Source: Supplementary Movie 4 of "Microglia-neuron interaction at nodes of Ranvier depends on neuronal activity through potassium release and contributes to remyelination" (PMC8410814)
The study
The authors ask whether microglia, the resident immune cells of the central nervous system, interact with axons at nodes of Ranvier (short unmyelinated gaps along myelinated axons), what controls this, and whether it matters for myelin repair. They use mouse and human tissue, live mice and cultured cerebellar slices.

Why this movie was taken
It is the remyelination example in a set of in vivo movies that also covers sham-injected and perilesional tissue. The dorsal spinal cord of an anaesthetised CX3CR1-GFP/Thy1-Nfasc186mCherry mouse was filmed by two-photon microscopy through a glass window, 11 days after injection of lysophosphatidylcholine (LPC), which causes focal demyelination. Green (GFP) is microglia; red (Nfasc186mCherry) marks nodes of Ranvier. Fields were chosen because a node was touched by a microglial cell at the start. The white arrowhead points to the node being followed. Single panel; one image stack every 10 min for 1 h; images realigned, filtered and background-subtracted. Scale bar 10 µm.

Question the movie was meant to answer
During remyelination, how does the spatial relation between a microglial cell and a node of Ranvier behave over one hour?

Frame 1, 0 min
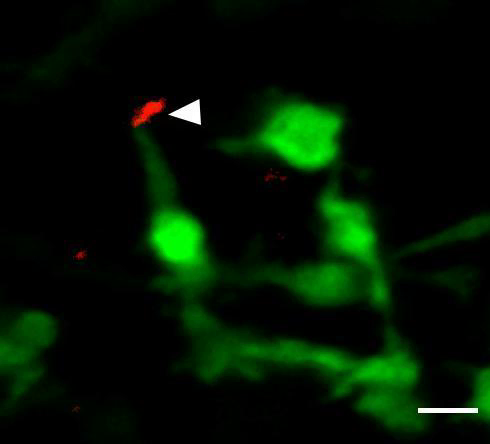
In this repairing spinal cord, a microglial cell reaches an axon at a node of Ranvier. Its CX3CR1-GFP-filled body, about 9 µm across, sends one unbranched process roughly 15 µm long, whose tip meets one end of the Nfasc186-mCherry-labelled node. At this resolution, that shows close apposition, not proven membrane contact.

Nodes are the gaps between myelin segments where clustered sodium channels regenerate the action potential; neurofascin-186 helps anchor this complex. In healthy tissue, microglia continually extend and retract fine processes to sample their surroundings. LPC strips myelin and disrupts nodes. By day 11, known from other work, oligodendrocytes are typically rewrapping axons and nodes are reassembling, while microglia shift from clearing debris toward supporting repair.

The neighbouring GFP-positive cells are crowded, with swollen bodies and few thick processes, which fits a reactive state rather than finely branched surveillance. Some could be infiltrating macrophages, which can also express CX3CR1. The followed node carries a strong, elongated neurofascin signal, whereas the other spots are small and weak, perhaps partial clusters or nodes mostly outside the imaged depth.

The next hour tests whether the process holds this node or merely samples it; one time point cannot tell.

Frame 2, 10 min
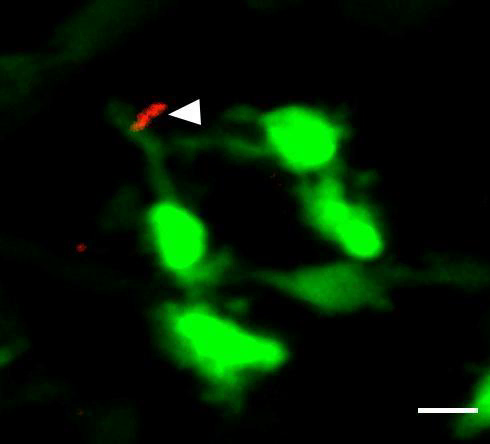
The microglial cell keeps its process on the followed node while remodelling the tip. The process still meets the same end of the neurofascin-186 cluster, but has thinned and now reaches about 6 µm past it, nearly at right angles to the long axis of the cluster, so it crosses the axon's likely path rather than following it. The contact therefore seems to persist while its shape changes, probably through actin-driven extension at the tip, though one 10-minute step cannot exclude brief detachment between stacks. The node itself keeps its place and length.

A neighbouring GFP-positive cell lengthens a thin process by about 7 µm toward the same area, near 0.7 µm/min, a rate microglial processes can easily reach. It stops about 5 µm short of the node but within 2 µm of the nodal cell's own process, so it may be meeting that cell rather than seeking the node.

Further away, the long arm between two lower cells is gone, and a compact, bright body lies at its former left end. Reactive cells can retract or migrate, but a shift in imaged depth could contribute, since several bodies also brightened together.

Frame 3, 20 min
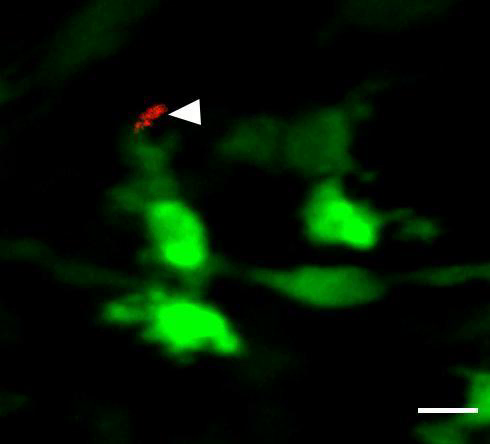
The microglial cell keeps its process at the followed node but reshapes it again. The stretch that had passed beyond the node is no longer visible, and the process is now broader and ends in two short horns. One horn meets the same end of the neurofascin-186 cluster and the other stops about 4 µm to the side, so the tip is starting to fork, probably by splitting its actin-driven outgrowth, while the approach to the node persists. The node stays in place; its patchier signal is not good evidence of disassembly.

A short lobe now lies against the base of this process. A faint, separate patch of GFP lay in the same spot at 10 min, so this may be another cell coming into view rather than an outgrowth of the nodal cell. The cell below pulls in one end by about 8 µm and shows protrusions on the opposite side, which coordinated actin extension and actomyosin contraction could produce.

The neighbour's process that had lengthened toward the node is lost from view, which gives no support for stable recruitment. Its body also dims sharply, and the small neurofascin spots elsewhere vanish together. Such axonal landmarks are unlikely to disassemble as a group in 10 minutes, so the imaged depth has probably shifted and the neighbours' changes should not be read as simple movement.

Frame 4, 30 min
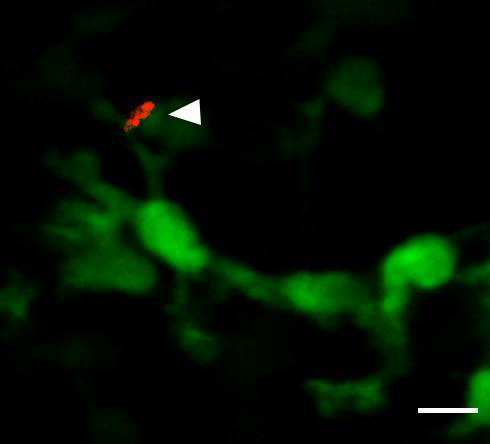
The microglial cell still directs its process at the followed node, now drawn into a slender stalk that forks about 7 µm from the body, with longer arms than the two short horns at 20 min. The approach is faint here: the brighter part of one arm stops about 2.5 µm short of the neurofascin-186 cluster, and only dim GFP bridges the gap to its usual end. A dim strand again reaches nearly 7 µm beyond that end, as at 10 min, which suggests that the process still passes the node as a thin extension. The node keeps its length and compact shape.

The other arm points to a dim GFP-positive structure roughly 10 µm wide that now lies against the node's opposite flank. It may belong to another cell, so more than one microglial cell could be close to this node.

The neighbours look very different: the bright cell below is gone from its place, and a broad ruffled cell lies beside the nodal cell where the lobe appeared at 20 min. A strand joins the two, but its owner is unclear. Reactive cells can migrate, but the whole field is dimmer and the small neurofascin spots are still missing, so a depth shift is likely and I would not read speeds from these changes.

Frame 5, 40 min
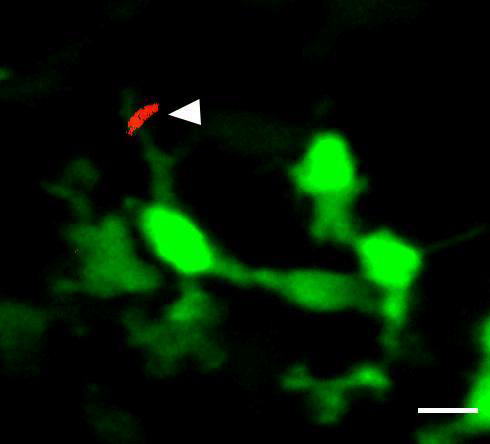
The microglial cell keeps its process at the followed node. The fork, visible since 20 min, persists with a thicker stalk; one arm is brighter again and reaches the cluster near the same end. Beyond that end a thin, dim strand still extends about 7 µm. Keeping this branched geometry across several stacks suggests a stabilised branch, perhaps held by adhesion or local signals from the axon, though neither is tested here. The node keeps its roughly 7 µm length.

The side arm is now only a faint thread, leading toward a dim smear of GFP that runs to a bright neighbour. It could therefore be a link between two cells rather than a second probe of the axon.

Elsewhere, the rounded cell to the right becomes angular and its body lies about 5 µm from its previous place, while a thin process still runs away behind it, consistent with body translocation. A bright cell now abuts it, about 14 µm from where a dim one lay; migration is possible, but widespread brightening again suggests a depth change.

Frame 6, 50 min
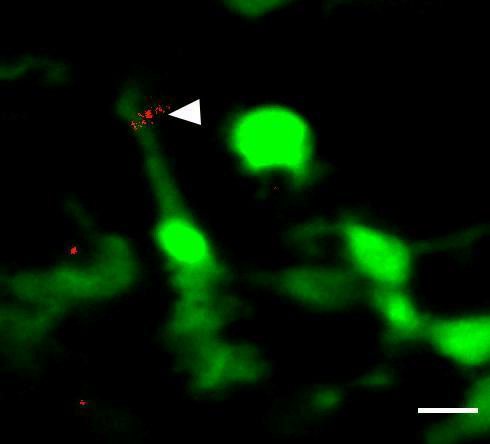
The microglial cell keeps its process at the followed node, now as one straight process that crosses the same end of the neurofascin-186 cluster and swells into a bulb about 4 µm across, reaching about 7 µm beyond it. Dimmer strands lay past this end at 10, 30 and 40 min, so the extension beyond the node is recurrent, and the bulb is probably a strand that has enlarged by local actin assembly or come more fully into view. The fork is gone: the side arm may have retracted, or lie outside the imaged depth.

The nodal signal is fainter and fragmented but spans the same place. Two small neurofascin spots that had been missing or barely visible reappear brightly in this stack, so the imaged plane has probably moved again, and the patchiness is weak evidence of disassembly.

The cell's body looks shorter and rounder, its apparent link to the central elongated cell has faded, and GFP-positive material now trails from its far side. A large rounded cell lies about 10 µm from where the upper bright cell was, closer to the node without touching it. Migration near 1 µm/min is plausible, but a depth change or a different cell remains possible.

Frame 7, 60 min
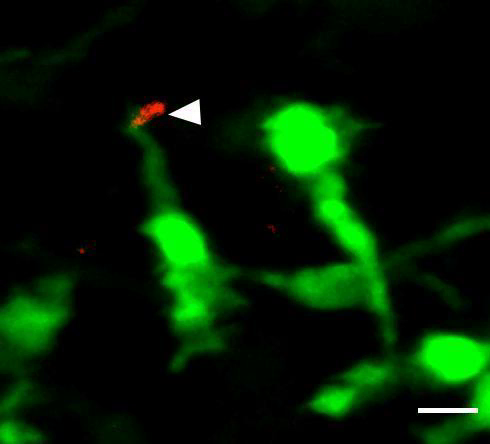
The microglial cell ends the hour with its process still at the followed node, and the bulb beyond it is no longer visible. The process, about 14 µm long, bends to the same end of the neurofascin-186 cluster, where the two signals overlap, so the extension past the node comes and goes while the approach persists. The node's signal is again strong and compact across 6 to 7 µm, which argues against the disassembly considered at 50 min.

The field now resembles its 0 min state more closely than any stack since 10 min. The large cell, the angular cell with its thin tail, the central elongated cell and several small neurofascin spots lie close to where they began. This return weakens a reading of the earlier changes as migration and favours reversible shape change, shifting imaged depth, or both. The large cell's position about 5 µm farther from the node, with short spikes, fits the same view.

Apposition through the hour, faintest at 30 min, suggests that the process is locally held, possibly by adhesion or axonal signals. Brief detachments, membrane contact and any effect on remyelination remain untested, and this node was chosen because it was already touched.

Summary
In this repairing spinal cord, a reactive microglial cell keeps one process at a node of Ranvier while remodelling its tip. At 0 min a process of about 14 µm meets one end of the neurofascin-186 cluster. At 10 min it passes that end by about 6 µm, nearly at right angles to the cluster. At 20 min it ends in two short horns, one at the node; the fork lengthens at 30 min and persists at 40 min. Dim strands past the node are visible again at 30 and 40 min, a bulb lies there at 50 min, and at 60 min the process ends at the node once more. Local actin assembly and retraction probably drive these changes, with adhesion or axonal signals possibly holding the approach. The node stays in place, and its patchy signal at 20 and 50 min recovers.

Neighbouring GFP-positive cells change more, but at 60 min the field again resembles 0 min. Small neurofascin spots also vanish at 20 and 30 min and return by 50 to 60 min. That weakens a reading of migration: a shift in imaged depth, with some reversible shape change, fits better.

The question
The microglial cell stays closely apposed to the followed node for the hour, through one process whose tip shape changes. The movie answers the question partly. Contact is best supported at 0, 10, 20, 50 and 60 min; at 40 min the arm is thin, and at 30 min only dim GFP bridges the last 2.5 µm. Ten-minute sampling could miss brief detachments, and this resolution cannot prove membrane contact. One node, chosen because it was already touched, cannot show how often microglia make, keep or lose such contacts. In the companion movies, a sham-injected example also keeps its contact for an hour, while a perilesional example at 7 days loses it from 30 min onward. Lasting contact is therefore not special to remyelination, and single examples cannot show that repair stabilises it or that it helps repair.

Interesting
1. The process returns to the same end of the cluster despite extending past it at 10, 30, 40 and 50 min. A local cue at that end, perhaps from the paranode, could guide it, or simple geometry could. The repeated location is fairly clear; the cause is a guess. Test: image many nodes faster, then label Caspr and myelin in the same axons.

2. The neurofascin-186 cluster spans about 7 µm, whereas mature nodes average about 1 µm in rat optic nerve and 1.5 µm in cortex (PMC5313058). Sham nodes filmed in the companion movies also look about 4 to 6 µm long, so blur, display or reporter overexpression probably explains much of the length. An immature node or merging clusters remain possible for this more elongated one. Confidence is low. Test: super-resolution of sodium channels and Caspr, with imaging over days.

3. Neighbouring cells nearly regain their starting layout at 60 min. Reactive cells may flex around anchored positions, or imaged depth may have shifted. The resemblance is clear, and the loss and return of immobile neurofascin spots makes a depth contribution likely. Test: full-depth stacks with a fixed vascular or axonal landmark and sparsely labelled microglia.

